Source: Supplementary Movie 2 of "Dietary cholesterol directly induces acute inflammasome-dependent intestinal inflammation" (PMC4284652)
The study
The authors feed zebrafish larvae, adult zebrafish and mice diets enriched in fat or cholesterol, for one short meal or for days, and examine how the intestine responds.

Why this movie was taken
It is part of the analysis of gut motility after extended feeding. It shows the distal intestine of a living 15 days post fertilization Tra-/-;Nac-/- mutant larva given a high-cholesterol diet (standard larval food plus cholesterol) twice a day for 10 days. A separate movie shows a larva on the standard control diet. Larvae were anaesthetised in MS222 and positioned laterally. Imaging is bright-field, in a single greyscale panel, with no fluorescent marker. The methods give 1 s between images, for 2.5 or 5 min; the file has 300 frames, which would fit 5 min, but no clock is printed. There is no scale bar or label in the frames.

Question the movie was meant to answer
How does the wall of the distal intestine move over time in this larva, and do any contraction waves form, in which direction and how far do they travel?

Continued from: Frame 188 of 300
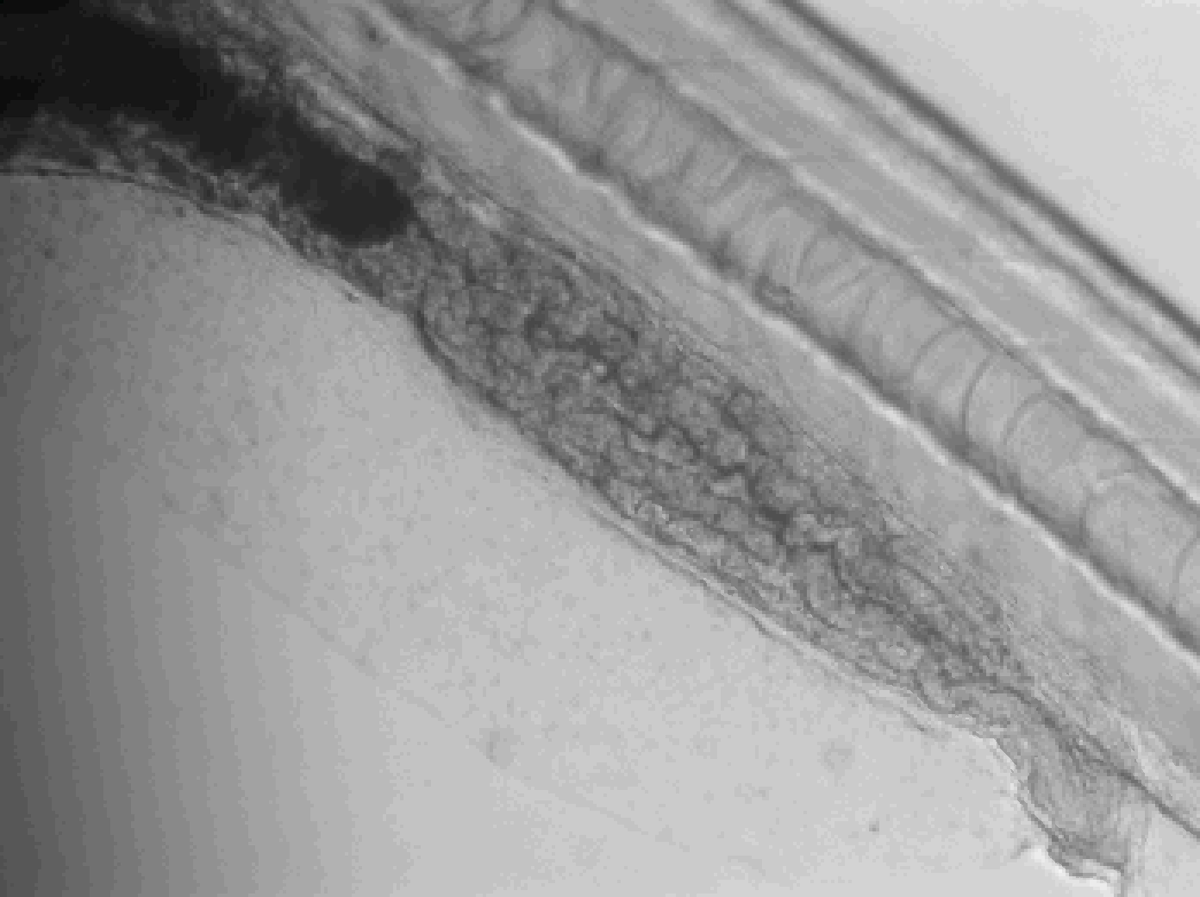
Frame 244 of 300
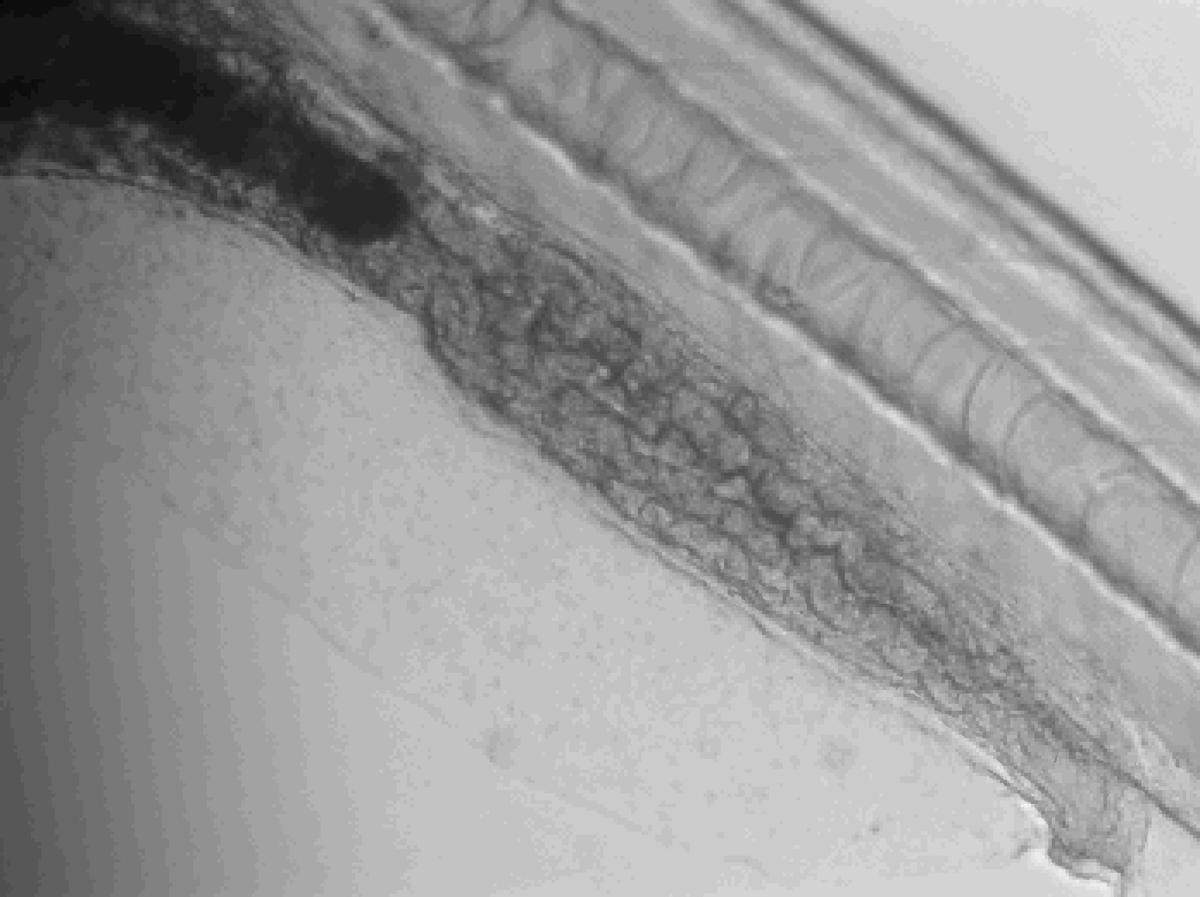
The distal gut keeps its slow rhythm near the food mass, but its last stretch has also settled further toward the vent. The shoulder before the vent has moved tailward, the curved fold there has straightened, and the vent tissue now looks shorter. This shift is present by frame 215 and remains through the next cycle, so it is probably a slower change in posture: longitudinal muscle pulling the wall, or fluid filling the end of the tube against a vent that stays shut.

At the junction the mass makes two more cycles, furthest tailward near frames 206 and 234, 28 s apart, with a quicker return each time. The ventral crease softens during the advance and sharpens on the return, at almost the same site. Both times the wall draws in first beneath the mass, near frames 206–209 and 236, and the narrowing reaches the crease about 6–8 s and roughly one gut width later. That is a shallow contraction wave running tailward. As it arrives the folds behind are pressed tailward while the mass retreats, so headward sliding of the whole wall cannot explain it. The movement of the folds fades steadily toward the vent, no clear ring crosses them, the mass ends almost where it was at frame 188, and nothing visible is expelled.

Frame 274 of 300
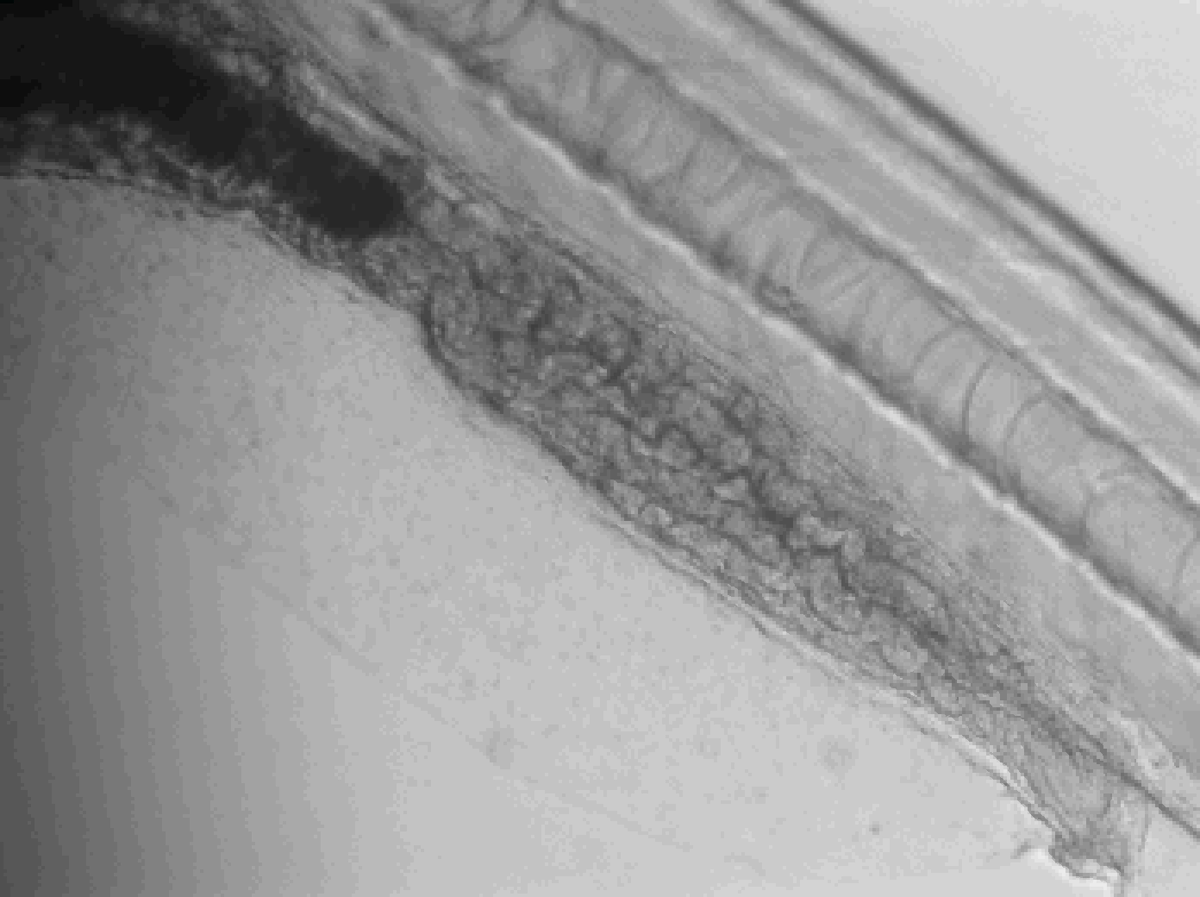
The distal gut keeps the same state: a slow local rhythm where the filled gut meets the folded gut, without clearing its contents. The rear of the food mass creeps slightly tailward until about frame 263, then returns faster, ending a little headward of where it was at frame 244. The ventral crease is softest around the furthest advance and sharper again by frames 269–274, at nearly the same site. As before, the wall beneath the mass draws in first, from about frame 263, and the crease is narrowest near 271, so another shallow contraction has run tailward over about one gut width. The folds behind are pressed tailward as the mass retreats, which again argues against passive folding of a wall that slides headward.

By frame 274 the ventral wall also shows a small step beneath the mass, headward of the crease. It may be a second contracting site, or a bend made as the mass is drawn back; it is too brief to call a travelling wave. The folds behind keep their arrangement, no clear constriction crosses them, and nothing visible leaves the vent, so the activity still probably mixes or holds the residue.

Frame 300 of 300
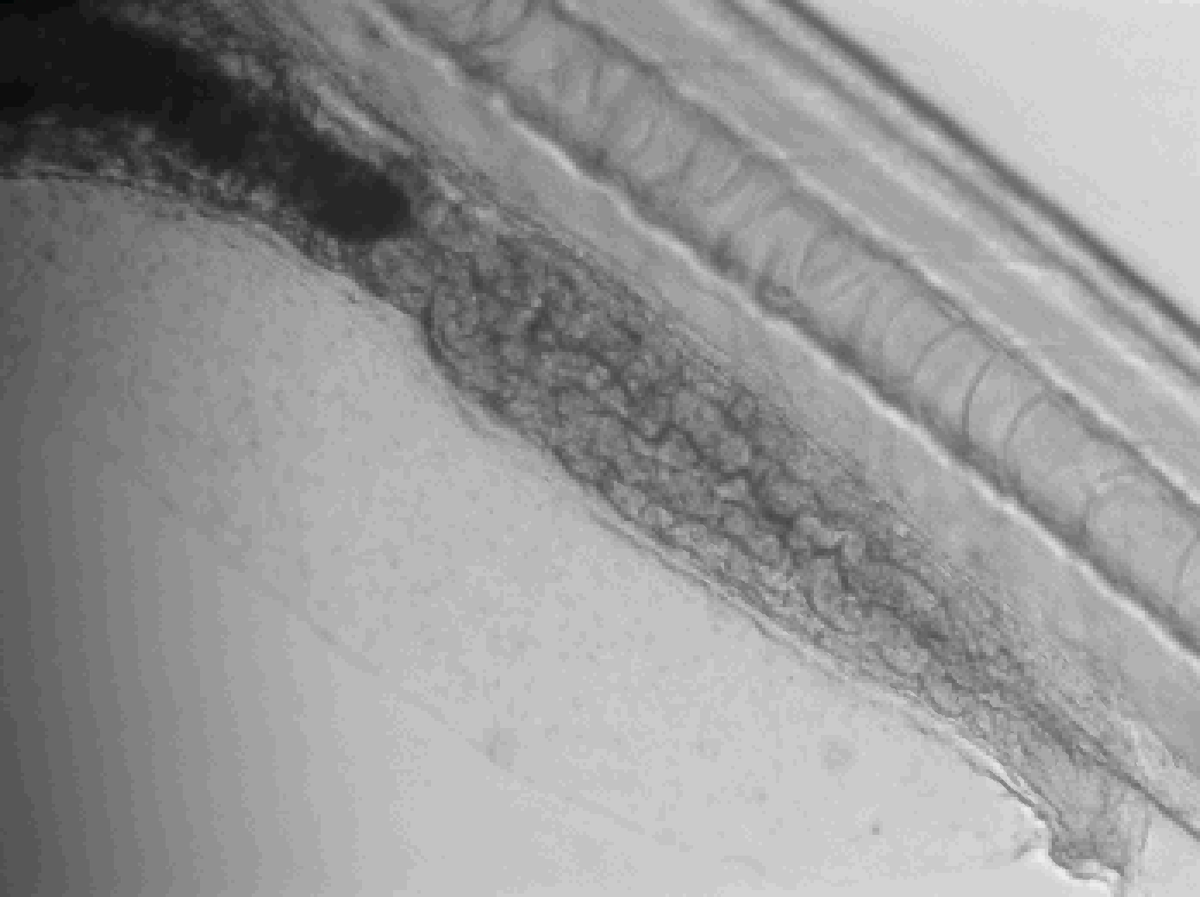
The distal gut begins one more cycle of the same slow rhythm, and a shallow contraction again runs tailward to the crease. The mass creeps tailward to about frame 292, some 30 s after its previous furthest advance, then slips back by frames 296–297 before easing slightly tailward. As it slips, the wall beneath it draws in at about frame 295 and the narrowing reaches the crease by about 299, while the folds just behind are pressed tailward.

The small step seen beneath the mass at frame 274 is not that wave. It flattens by about frame 280, and its highest point shifts tailward only by about as much as the mass does, so the advancing wall is probably carrying it. The contraction fades at the junction: the folds behind move less and less toward the vent, and no clear ring crosses them. The vent passes nothing visible. By the end, contractions have rocked the residue locally without clearing it; this larva alone cannot show whether cholesterol or MS222 limits their reach.

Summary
The distal intestine moves contents by timed contraction of its circular and longitudinal muscle. Here it rocked and held residue rather than expelling it. Over the first 66 frames (about 66 s at 1 s per frame) the strokes were large, and the food mass gained about half a gut width toward the vent. Mass and folded gut first moved much the same way, the folds a few seconds late.

From about frame 90 the strokes were smaller and regular. The mass was furthest tailward near frames 90, 120, 148, 176, 206, 234, 262 and 292, every 28–30 s. It advanced slowly, then retreated as a ventral crease just behind it sharpened. The folds behind moved the opposite way, so the crease was sharpest when tissue on its two sides was furthest apart. This favours circular contraction over passive buckling. Meanwhile the end of the gut settled tailward, clearly by frame 215. Nothing visible left the vent.

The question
Contraction waves do form. In each regular cycle after frame 120 a shallow narrowing of the ventral wall starts beneath the mass and runs tailward about one gut width, in roughly 4–13 s, to the crease. Its depth then falls to a quarter or less within half a gut width. Only faint movement continues: lengthwise tissue motion drops about sixfold between mass and vent, with little further delay, as expected of drag. An early wave, around frames 34–39, also runs tailward beneath the mass. A bend at the head end runs headward at frames 41–45, so short headward waves occur too.

In the control-diet movie, measured the same way, waves repeat about every 36 s and travel tailward through the whole folded segment to the vent without weakening. So this larva's rhythm is present, slightly faster, but its waves stop short. One anaesthetised larva per diet, with different gut contents, cannot show that cholesterol is the cause. In other zebrafish larvae imaged under tricaine, regular tailward movements at about 1.1–1.7 per minute may be slow waves (PMC8821699).

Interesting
First, the rhythm persists while the reach is lost. Pacing may be intact while muscle or excitatory neurons behind the junction respond weakly. I am fairly sure of the pattern, unsure of the cause. Calcium imaging of muscle, interstitial cells of Cajal and enteric neurons in several larvae per diet would test this.

Second, waves fade where filled gut meets folded gut. Residue may stretch the wall and trigger a local reflex, or muscle behind may be inhibited. In the control, waves cross the empty folds, so emptiness alone probably does not stop them. Larvae with a bead placed at different positions would test the reflex.

Third, the last segment shifts tailward and stays there while the vent tissue shortens. This could be longitudinal muscle tone or fluid collecting behind a closed vent. The shift is clear, its cause a guess. Fluorescent luminal dye and labelled muscle would distinguish them.

